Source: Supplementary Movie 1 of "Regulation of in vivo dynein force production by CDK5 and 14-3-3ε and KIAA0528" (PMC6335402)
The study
The authors ask how the microtubule motor dynein, which carries cargo toward the nucleus, is regulated in living COS-1 cells (a monkey cell line that lacks Tau). They test the kinase CDK5 and associated proteins by knockdown or mutant expression, and examine lipid droplets, lysosomes and mitochondria.

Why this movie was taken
It is sample data for lysosome particle tracking in control cells; a companion movie shows CDK5 knockdown cells. Whether these controls received scrambled siRNA is not stated for this file. By the methods, lysosomes are labelled with LysoTracker Red DND-99 (bright in the greyscale image), and live cells are imaged in semi-TIRF with 568 nm excitation at 10 frames per second, 60 nm per pixel. The field would then be about 12 by 11.5 µm and the 400 frames about 40 s, if every frame was kept. Single panel; no clock or scale bar is visible in the frames shown.

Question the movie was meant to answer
How do individual lysosomes behave over time in control cells, in their movement, pauses, direction and outline?

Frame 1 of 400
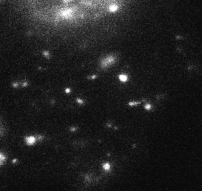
Lysosomes in this COS-1 cell are spread through thin cytoplasm as separate acidic organelles. Their proton pumps keep the lumen acidic, which traps LysoTracker, and late endosomes may also be labelled. In cells like this, dynein carries lysosomes toward microtubule minus ends, usually near the nucleus, and kinesins carry them outward. Opposing motors, tethers or obstacles can make them pause or reverse. The study asks how CDK5 and its partners tune dynein. From other work, CDK5 phosphorylates Ndel1, which acts with Lis1 on dynein. This control shows traffic with CDK5 present.

About twenty lysosomes are visible, some compact and bright, others faint. Brightness combines size, acidity and depth in the semi-TIRF field, so the faint ones need not be less acidic. The diffuse glow along one edge is probably a thicker region with lysosomes out of focus, perhaps the perinuclear cluster, which would make that the inward direction; the nucleus itself is not identifiable. Several lysosomes sit in close pairs, and one has a thin extension of nearly a micrometre toward a round neighbour. That could be a tubule or unresolved small lysosomes; it is too long for typical motor-driven motion within one 100 ms frame. Which lysosomes are moving cannot yet be told.

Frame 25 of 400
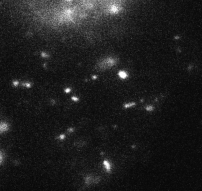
Two lysosomes that began side by side take opposite, directed runs over about 2.4 s, while most others only jitter. The larger travels steadily for nearly 2 µm, at up to about 1 µm/s; the smaller goes about 1.3 µm the other way, then slows sharply beside another lysosome. Such speed and persistence fit microtubule motors, but both paths run mainly sideways to the presumed perinuclear side, so neither can be assigned to dynein or kinesin. They may have separated from a contact or merely started as neighbours; fission is not shown. The larger one dims and blurs as it goes, so it probably climbs away from the coverslip rather than losing acidity.

The lysosome with the extension shifts away from its round neighbour and tilts as one elongated body, favouring a tubule or tethered pair over a bridge between the two. Another lysosome turns from round to a rod about 0.8 µm long and stays so, through stretching, reorientation or an unresolved partner. A third, nearly still until then, makes a late 0.3 µm step toward a compact neighbour.

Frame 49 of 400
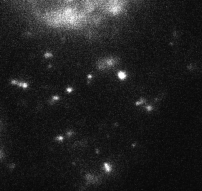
A motor burst carries one lysosome past its neighbour without capture or fusion, while most others only jitter. The elongated lysosome, probably the one that stepped late in the last interval, closes on the compact one, hesitates beside it for roughly half a second, then jumps nearly 0.6 µm past it in 0.4 s (about 1.4 µm/s) and slows beside a faint, parked lysosome. This stop-and-go suggests motors engaging against a brief obstacle, tether or opposing motor; the sideways path still does not reveal which motor.

The lysosome with the extension, now a rod about 0.7 µm long, slides some 0.6 µm back toward its cluster, mostly over the last 1.4 s, and ends against faint neighbours, where its outline can no longer be separated from theirs. Its return suggests a reversal of pulling or recoil on a tether. In a different group, a close pair with one elongated member resolves at times into three spots and ends as a near-continuous row. Contact is plausible; fusion is not shown. The largest bright lysosome stays almost still, so the pausing is not field-wide drift.

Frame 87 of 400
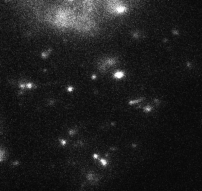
Motors now separate and gather lysosomes while others stay parked. Probably the same lysosome that earlier passed its neighbour pauses for about a second beside the faint one, then runs nearly 2 µm at roughly 0.8 µm/s and dims beside the lysosomes that formed a row. The faint lysosome stays where it has been since the start, so the two were only temporary neighbours, not tethered cargo. The row loses its outermost spot, which blurs within about a second, probably moving in depth, and leaves two main spots; fusion is not shown.

A bright, elongated lysosome holds still, then within about a second resolves into two spots roughly 0.6 µm apart. Fission, a stretched tubule and two touching lysosomes parting would all look like this. In the last 0.6 s, the rod-shaped lysosome that had returned to its cluster starts sliding out again, and with a faint neighbour behind it forms a thin, straight line about 0.9 µm long. Two organelles in line would explain this; a tubule being stretched along a microtubule would look similar.

A spot within the diffuse glow blurs and then sharpens again, probably as a lysosome moves in depth, supporting out-of-focus lysosomes there. These events still do not distinguish dynein from kinesin.

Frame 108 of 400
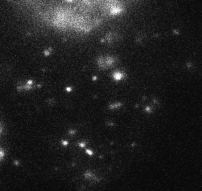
Motors carry two elongated assemblies across the cytoplasm at once, each in bursts. The bright pair that had just resolved travels about 1 µm together, covering most of it in the first second at up to roughly 0.9 µm/s, then slows beside a faint lysosome. Its spacing stays near 0.6 µm, so the two are probably joined by a tether or thin tubule, though they may simply share a track. Their oblique path has a component toward the presumed perinuclear side, compatible with dynein but not proof of it.

The thin line comes apart as it leaves its cluster: within about 0.4 s a rod some 0.7 µm long runs on, while the faint neighbour stays behind where it had been before. The line is therefore better read as a separate elongated carrier end to end with a parked lysosome than as a tubule anchored to the cluster. The rod moves about 1.2 µm sideways, pausing roughly 0.5 s midway, and ends broader and beaded, perhaps partly from defocus.

A diffuse organelle emerges at the edge of the glow and drifts away, suggesting outward transport from that region. A compact lysosome nearby stays almost still.

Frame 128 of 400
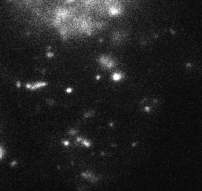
The bright pair moves like a flexible train rather than a rigid unit. It waits about 0.7 s, then the rear lysosome closes on the front one until the two form a curved body, and only afterwards does the front one step ahead. The spacing falls from about 0.6 to 0.45 µm, weakening my earlier inference of a fixed tether; a slack tubule or independent lysosomes on one track also fit. The rear one advances about 0.6 µm toward the presumed perinuclear side, compatible with dynein.

The elongated carrier runs on about 1.6 µm at roughly 0.8 µm/s, mainly sideways and slightly away from the glow. It briefly sharpens into a rod, then dims, probably climbing away from the coverslip.

In the cluster farther along, an elongated body sharpens within about half a second directly against a compact lysosome that was already there, so the two look like one continuous 1.2 µm rod, with a separate small lysosome nearby. Descent into focus in line with the compact one explains this best; tubulation remains possible, and fusion is not shown. The glow also extends a lobe outward, probably shifting out-of-focus lysosomes, while the compact lysosomes stay parked.

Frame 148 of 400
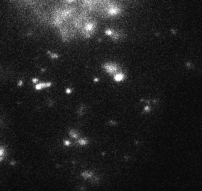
Lysosomes pull apart, regroup and emerge from the glow over these 2 s. The 1.2 µm rod forks into a shorter rod, which slides a few tenths of a micrometre, and a compact round lysosome that moves about 0.5 µm beside it. The compact one had been distinct before the rod formed, so these were two lysosomes in line drawn onto diverging paths; fission of a tubule is not needed.

The longest run belongs to a small, faint lysosome far from the glow: it waits, then covers about 1.4 µm in 1.2 s, peaking near 1.6 µm/s. Its curved, mainly sideways path names no motor. At the edge of the glow, a lysosome brightens and sharpens while moving about 0.5 µm outward within roughly a second, then parks beside a diffuse organelle. If the glow is perinuclear, this fits kinesin-driven transport. Another lysosome comes into focus within the glow with little sideways motion.

The bright pair breaks up: one member joins the faint neighbour on the glow side while the other stays behind, further weakening the tether idea. A large blurred lysosome creeps about 0.5 µm toward the nearly parked bright one until they appear to touch. Both outlines persist, so contact is plausible but fusion is not shown.

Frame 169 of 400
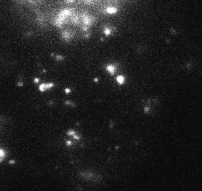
Lysosomal contacts dissolve or rearrange in this interval, and transport is slower than before. The large blurred lysosome and its bright neighbour stay together for most of the 2 s, then a dark gap opens between them as the blurred one becomes more compact and the bright one moves about 0.2 µm. They were probably only touching; the end of a brief docking would look the same.

The elongated carrier that had crossed from the other cluster glides about 0.8 µm sideways toward a parked compact lysosome at roughly 0.4 µm/s, half its earlier speed, turning from upright to nearly flat as it goes. That persistence suggests motor transport under drag or opposition. In the group probably containing the broken-up pair, two lysosomes line up as a rod, then draw closer at an angle, consistent with flexible neighbours rather than one stiff tubule.

At the glow's edge, the diffuse organelle beside the outward-moving lysosome fades within a second, leaving one compact spot. Climbing out of focus or overlap is more likely than proven fusion. Inside the glow, one spot blurs while a curved group sharpens, so lysosomes there also move in depth.

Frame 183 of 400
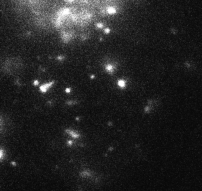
At the glow's edge, motors probably draw two lysosomes apart. The compact spot left after its diffuse companion faded stretches within half a second, then resolves into two spots about 0.5 µm apart by the end of this 1.4 s interval. One stays nearly in place while the other moves toward the glow; if that side is perinuclear, dynein could be pulling it. The second body emerges on the side opposite the faded companion, so it need not be the same organelle; two overlapping lysosomes parting and fission would look alike.

The bright lysosome that had just lost contact moves another 0.25 µm or so from its blurred neighbour, mostly in the first 0.7 s, then stops. Their continued parting supports a loose contact without a lasting tether.

The bright two-lobed body turns and becomes a tapered wedge, through a short tubule or a partly hidden neighbour. A small lysosome creeps about 0.3 µm, dimming and resharpening on the way, so its brightness reflects changing depth more than lost acidity.

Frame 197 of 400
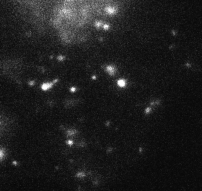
Lysosomes make only short, slow moves over this 1.4 s; none visibly makes the long runs seen earlier. One compact lysosome stays parked for about half a second, then moves roughly 0.3 µm sideways at about 0.3 µm/s. This could be a motor working against drag or a tether, but constrained drift is also possible.

Nearby, the wedge-shaped lysosome's tapered side narrows into a thin neck with a small swelling at its tip. A tubule being pulled along a microtubule would look like this, as would a small lysosome partly separating; no scission is visible. Its former close neighbour moves about 0.25 µm the other way and dims.

At the glow's edge, the two lysosomes stop separating and instead pivot, staying about 0.5 µm apart. This weakens the idea of sustained dynein pulling. The blurred lysosome extends back toward its bright, parked neighbour, partly reversing their separation.

The curved group in the glow blurs while faint peripheral lysosomes sharpen, so a slight focus shift could explain part of this apparent depth movement.

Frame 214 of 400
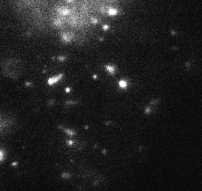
Motors resume brief directed runs while most lysosomes stay parked. Farthest from the glow, one lysosome travels about 0.9 µm sideways, covering most of it in the first 0.8 s at nearly 0.9 µm/s, then slows. The compact lysosome next to the wedge-shaped one steps about 0.35 µm in roughly half a second and stops. That step undoes its move of the last interval and returns it to its old place, as recoil on a tether or a switch between opposing motors would; reversals of this kind arise in vitro from dynein and kinesin alone (PMC10662051).

The wedge-shaped lysosome advances about 0.4 µm in the direction of its thin extension, while the neck fills out until body and tip form a tapered rod. No small lysosome buds off. A motor-pulled tubule with the body flowing after it would fit, as would a small neighbour sliding alongside. The path leans toward the presumed perinuclear side, compatible with dynein.

At the glow's edge the pair parts again, from about 0.5 to nearly 0.8 µm, as the inner member blurs, moves inward and resharpens.

Lysosomes in the glow sharpen while some peripheral ones dim, the reverse of the last interval, strengthening the case for a slight focus or tilt change.

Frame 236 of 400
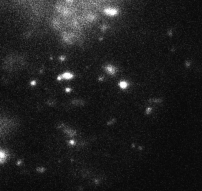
A lysosome shifts its bulk along its own extension while motors drive several long runs elsewhere. The wedge-shaped lysosome advances about 0.6 µm as a whole. Its thick end, at first at the rear, evens into a short rod after about a second, then reappears at the front with a small bead trailing behind. This fits membrane and lumen flowing into a motor-pulled tubule, strengthening that reading, but a large lysosome sliding past a small one would look similar. The bead stays attached or touching; no scission is visible.

Farthest from the glow, a lysosome, probably the earlier runner, covers about 1.5 µm steadily at 0.7 µm/s. A small faint one probably goes 1.8 µm the opposite way, ending beside another. A third runs about 0.8 µm obliquely toward the glow, near 1 µm/s, then stalls and fades. Only this last path hints at dynein.

Glow lysosomes sharpen, then blur, while some peripheral ones sharpen, again suggesting a focus or tilt change. The large bright lysosomes stay parked.

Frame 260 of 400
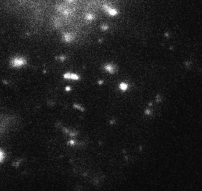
A large acidic organelle rises out of blur while barely moving sideways, probably because it descends toward the coverslip. The diffuse patch beyond the wedge-shaped lysosome condenses into a bright body nearly 1 µm wide, mostly within the first 1.2 s. Some glow lysosomes also sharpen, so a focus change may contribute, but compact neighbours change too little for it to explain everything.

The compact lysosome nearby, the wedge's former close neighbour, waits about 0.6 s, runs roughly 0.7 µm sideways at close to 1 µm/s, dims and is lost, probably in depth. Another covers about 0.7 µm at a similar speed, then slows beside a neighbour; the two later form one dim, blurred body. Overlap is as likely as fusion.

The wedge-shaped lysosome's trailing bead stays close for about 2 s, then catches up in the last 0.4 s, forming a two-part rod about 1 µm long. Retraction of a tubule fits, as does a small lysosome following on the same track; the body's sideways advance identifies no motor.

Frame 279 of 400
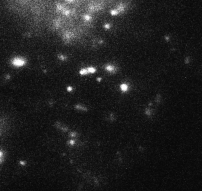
Motors now carry the wedge-shaped lysosome and its former trailing bead as one train, in a steady run of about 1 µm at roughly 0.5 µm/s. The train tilts within the first 0.3 s, then keeps two distinct lobes about 0.45 µm apart. A retracting tubule should have been absorbed into the body, so this favours two docked or linked lysosomes over the retraction I suggested, although a constricted single organelle remains possible. The path is mainly sideways, with a small component toward the presumed perinuclear side, so it identifies no motor. The large neighbour ahead stays parked.

At the glow's edge, a bright lysosome has a blunt extension on one side for about 1 s, rounds up, then shows a more diffuse extension on the other. Pivoting could explain this, as could one neighbour leaving focus while another enters.

Far from the train, the dim body formed by two lysosomes in the last interval splits within 0.2 s. One member runs on at roughly 0.8 µm/s until it leaves the field or merges with a bright lysosome at its margin; the other stays and sharpens into a compact spot. Their clean parting favours a chance overlap, one lysosome passing another, over fusion.

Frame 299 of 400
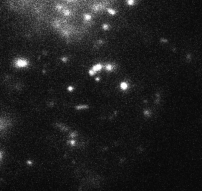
Motors carry the two-lobed train up to its large, parked neighbour, where it stalls. Its lobes advance roughly 0.4–0.5 µm, mostly over the first 1.3 s, while the pair tilts; the front lobe then nearly touches the neighbour and progress stops for about 0.7 s. The lobes stay about 0.45 µm apart through the turn, favouring a docked pair or constricted organelle over independent lysosomes. Crowding could explain the stall, as could motor detachment or opposition.

At the glow's edge, the diffuse extension becomes a compact lysosome and leaves its neighbour at roughly 0.8 µm/s during the first 0.7 s, then slows. This supports a separate neighbour coming into focus over pivoting. It leaves along the glow's margin, so the motor remains unclear.

A dim rod about 0.7 µm long, probably the elongated carrier parked here since its last run, pivots by about 25° without travelling, perhaps because its microtubule bends. A small peripheral lysosome creeps about 0.4 µm in uneven steps, half of it in one 0.3 s move. Several compact lysosomes remain parked.

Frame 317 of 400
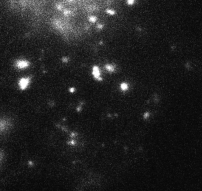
A large acidic organelle comes into view, probably by descending toward the coverslip while also sliding. A faint blur beside the parked bright lysosome becomes an intense body within about 0.9 s, while its compact neighbours hardly change, so refocusing alone cannot explain it. Its centre shifts about 0.5 µm over the first 1.3 s, in the direction of a tapered extension that appears as it sharpens and then shortens. A brief tubule or a partly hidden small lysosome could form that taper.

The stalled train pivots instead of advancing. Its front lobe backs off slightly from the large neighbour, while the rear lobe swings about 0.3 µm and a small lysosome nearby moves about 0.25 µm to meet it, leaving three bodies in a row. The lobe spacing shrinks to about 0.35 µm, so the link is flexible; contact is plausible, fusion is not shown.

A faint peripheral lysosome travels about 1.6 µm obliquely toward the glow at roughly 0.9 µm/s, compatible with dynein if that side is perinuclear. At the glow's edge, two lysosomes converge from about 1.2 to 0.6 µm, mostly in the first 1.2 s. The dim rod keeps pivoting steeply, then shortens and blurs, probably tilting in depth.

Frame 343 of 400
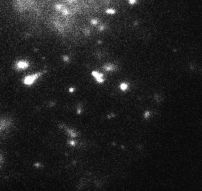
A large lysosome, the one that had just sharpened beside its parked neighbour, draws out a tapered tail, probably a tubule pulled along a microtubule. The tip advances about 0.3 µm in the first second, then lingers until the last few tenths of a second, when it reaches a faint small lysosome roughly a micrometre from the body's centre. The body elongates and follows by about 0.3 µm. Growth of the tail favours a tubule over the hidden small lysosome I offered as an alternative; in COS-7 cells, lysosomes extend lumen-filled tubules that need microtubules (PMC10203878). The faint lysosome has been parked at that spot throughout, so tip and neighbour now overlap; contact is plausible, but fusion or scission is not shown. The path is oblique, so the motor stays unknown.

The former train keeps pivoting, its upper lobe moving about 0.2 µm away from the large neighbour. The row compacts until its three bodies cannot be reliably counted, consistent with flexible contacts.

A small peripheral lysosome steps about 0.2 µm, pauses for over a second, then moves a similar distance the same way, as expected if motors re-engage after drag or a tether. Other compact lysosomes stay parked.

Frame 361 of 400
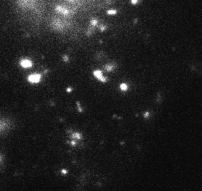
The large lysosome closes on the parked small lysosome that its tail had reached. The body moves about 0.35 µm, nearly all in the first 0.6 s, then stops, while the far spot stays within about 0.1 µm of where the small lysosome already lay. A tubule held at that contact could pull the body in; motors on the body would look the same. What remains between them is a thin neck, so the apparent tail may now be mostly the neighbour. Another large neighbour creeps about 0.2 µm the same way, while a nearby compact lysosome shifts oppositely, excluding simple drift.

The small peripheral stepper now runs 1.6 µm, peaking near 1.6 µm/s before slowing. It brightens, probably descending toward the coverslip. Its path, sideways and slightly away from the glow, does not identify the motor. A faint lysosome elsewhere slides about 0.5 µm sideways, then turns and travels some 0.9 µm straight away from the glow at about 0.7 µm/s, compatible with kinesin if that side is perinuclear; the turn suggests a change of microtubule.

In another cluster, a blurred streak shortens into a compact group, leaving a faint spot apart from it. The dim rod resharpens where it had blurred, now turned past the perpendicular, so it had tilted in depth rather than collapsed.

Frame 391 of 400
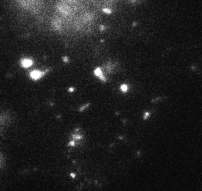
Lysosomes mostly stay engaged with local contacts over these 3 s, and one shows how a pull can act against an anchor. The beaded rod swings back about 75° around one nearly fixed end, mostly in the last 1.5 s, against the direction in which it had been turning. An attachment at that end, with a motor or a bending microtubule moving the other, would explain this; thermal pivoting is also possible, and the reversal argues against one steady pull.

The large tubule-bearing lysosome creeps another 0.25 µm or so, rounding up early. For about 2 s a faint spot and thin neck remain on its tubule side; they then merge into a continuous taper whose tip lies slightly farther out. A tubule under intermittent tension fits, but so does close contact with the small parked lysosome.

The earlier peripheral runner makes a burst of about 0.5 µm in under a second, then parks. In the last second a faint lysosome brightens and runs nearly 0.9 µm, mainly sideways. Another beside the glow drifts about 0.3 µm, mainly along its margin.

Lysosomes in and near the glow blur, as does the train's large neighbour, while some peripheral ones sharpen. This again suggests a focus or tilt change, so their fading need not mean transport or lost acidity.

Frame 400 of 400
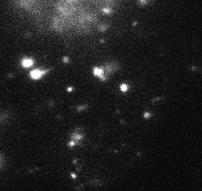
Most lysosomes end the movie held in place, with only a few still travelling over this last 0.9 s. The tubule-bearing lysosome keeps its taper and its place against the large parked neighbour, so pull and anchorage may balance for now. The faint runner of the last interval continues about 0.7 µm in half a second, near 1.4 µm/s, mainly sideways, passes close to another small lysosome without joining it, then fades, probably in depth. That other lysosome moves some 0.45 µm away from the glow at roughly 0.5 µm/s, and one at the glow's margin glides about 0.5 µm along it. If the glow is perinuclear, the outward one fits kinesin, but drift is possible over so short a path.

The beaded rod wobbles by 10–20° to either side while dimming and shifting about 0.1 µm, as a loosely held body would; defocus prevents a firmer reading of its anchor. A two-lobed lysosome becomes one round spot, through overlap or tilt as plausibly as fusion. Lysosomes in the glow and clusters blur further, again partly focus. In this control, then, brief motor runs interrupt long parking, without directions that isolate dynein.

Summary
Lysosomes in this COS-1 cell alternate long parking with brief transport, probably by microtubule motors. LysoTracker reports their acidic lumens; brightness also varies with depth. From other work, dynein carries lysosomes inward and kinesins outward, and CDK5 phosphorylates the dynein regulator Ndel1 (PMC9041303). Assuming 10 frames per second, two neighbours made opposite runs of about 1.3 and 2 µm by 2.4 s, and one passed a neighbour by 4.8 s. From 8 to 15 s, pairs and an elongated carrier travelled, then regrouped. Movement slowed near 17–20 s, before runs of 0.7–1 µm/s resumed by 23.5 s. A two-lobed train ran about 1 µm (25.9–27.8 s), then stalled beside a parked neighbour by 29.8 s and pivoted. A large lysosome came into view by 30.8 s, extended a tapered tail to a small parked lysosome by 34.2 s, then closed on it; a taper persists at 39.9 s. Contacts were frequent, but neither fusion nor fission was proven, and one merged-looking pair simply parted again.

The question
Partly answered. Individual lysosomes jitter or park for seconds, then step 0.2–0.5 µm or run 1–2 µm, typically at 0.5–1 µm/s with peaks near 1.6 µm/s (frames 25, 87, 148, 236, 361). Fast movement is rare: about 3% of tracked 0.8 s steps exceed 0.5 µm/s. Pauses often occur beside neighbours (49, 299). One compact lysosome stays near its place throughout, apart from a 0.3 µm step out and back (183–214). Outlines range from round to rods, wedges and tapered tails (128, 214, 343, 400). Direction is weakly answered: most paths run sideways, with a few inward (236, 317) and outward (148, 361) relative to a perinuclear side only presumed from the glow, so no motor is identifiable. Focus changes and overlap limit tracking and shape; lysosomes in the glow and at the periphery sharpen in opposition. In the single companion knockdown movie the same measure gives about 1%, but one field each cannot separate CDK5 from differences between cells.

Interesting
A large lysosome probably forms a tubule that meets a small parked lysosome, then jumps toward it (frames 317–361). Motors may pull membrane out and the body follow, with the contact as anchor; afterwards tubule and neighbour cannot be told apart. Moderately sure of the tubule, less of the mechanism. Lysosomes in COS-7 cells do extend tubules that need microtubules (PMC10203878). Test: image LAMP1-GFP with labelled microtubules at higher resolution, and inhibit dynein or kinesin-1 acutely.

Two lysosomal lobes travel and turn together, with spacing of 0.35–0.45 µm (frames 279–317). They could be docked lysosomes sharing motors, or one constricted organelle. Moderately sure they are linked, unsure how. Test: photoactivate membrane and lumenal markers in one lobe and watch for exchange; use electron microscopy after live imaging.

One rod about 0.7 µm long can probably be followed through the whole movie: it leaves a cluster, runs about 3 µm, parks, then rotates more than 100° one way and swings back about 75° (frames 87–391). A loose anchor, perhaps an ER contact or idle motor, could let it rock, as could a bending microtubule or thermal motion. Fairly sure of the rocking, unsure of its cause. Test: co-image ER and microtubules, and depolymerise microtubules with nocodazole.

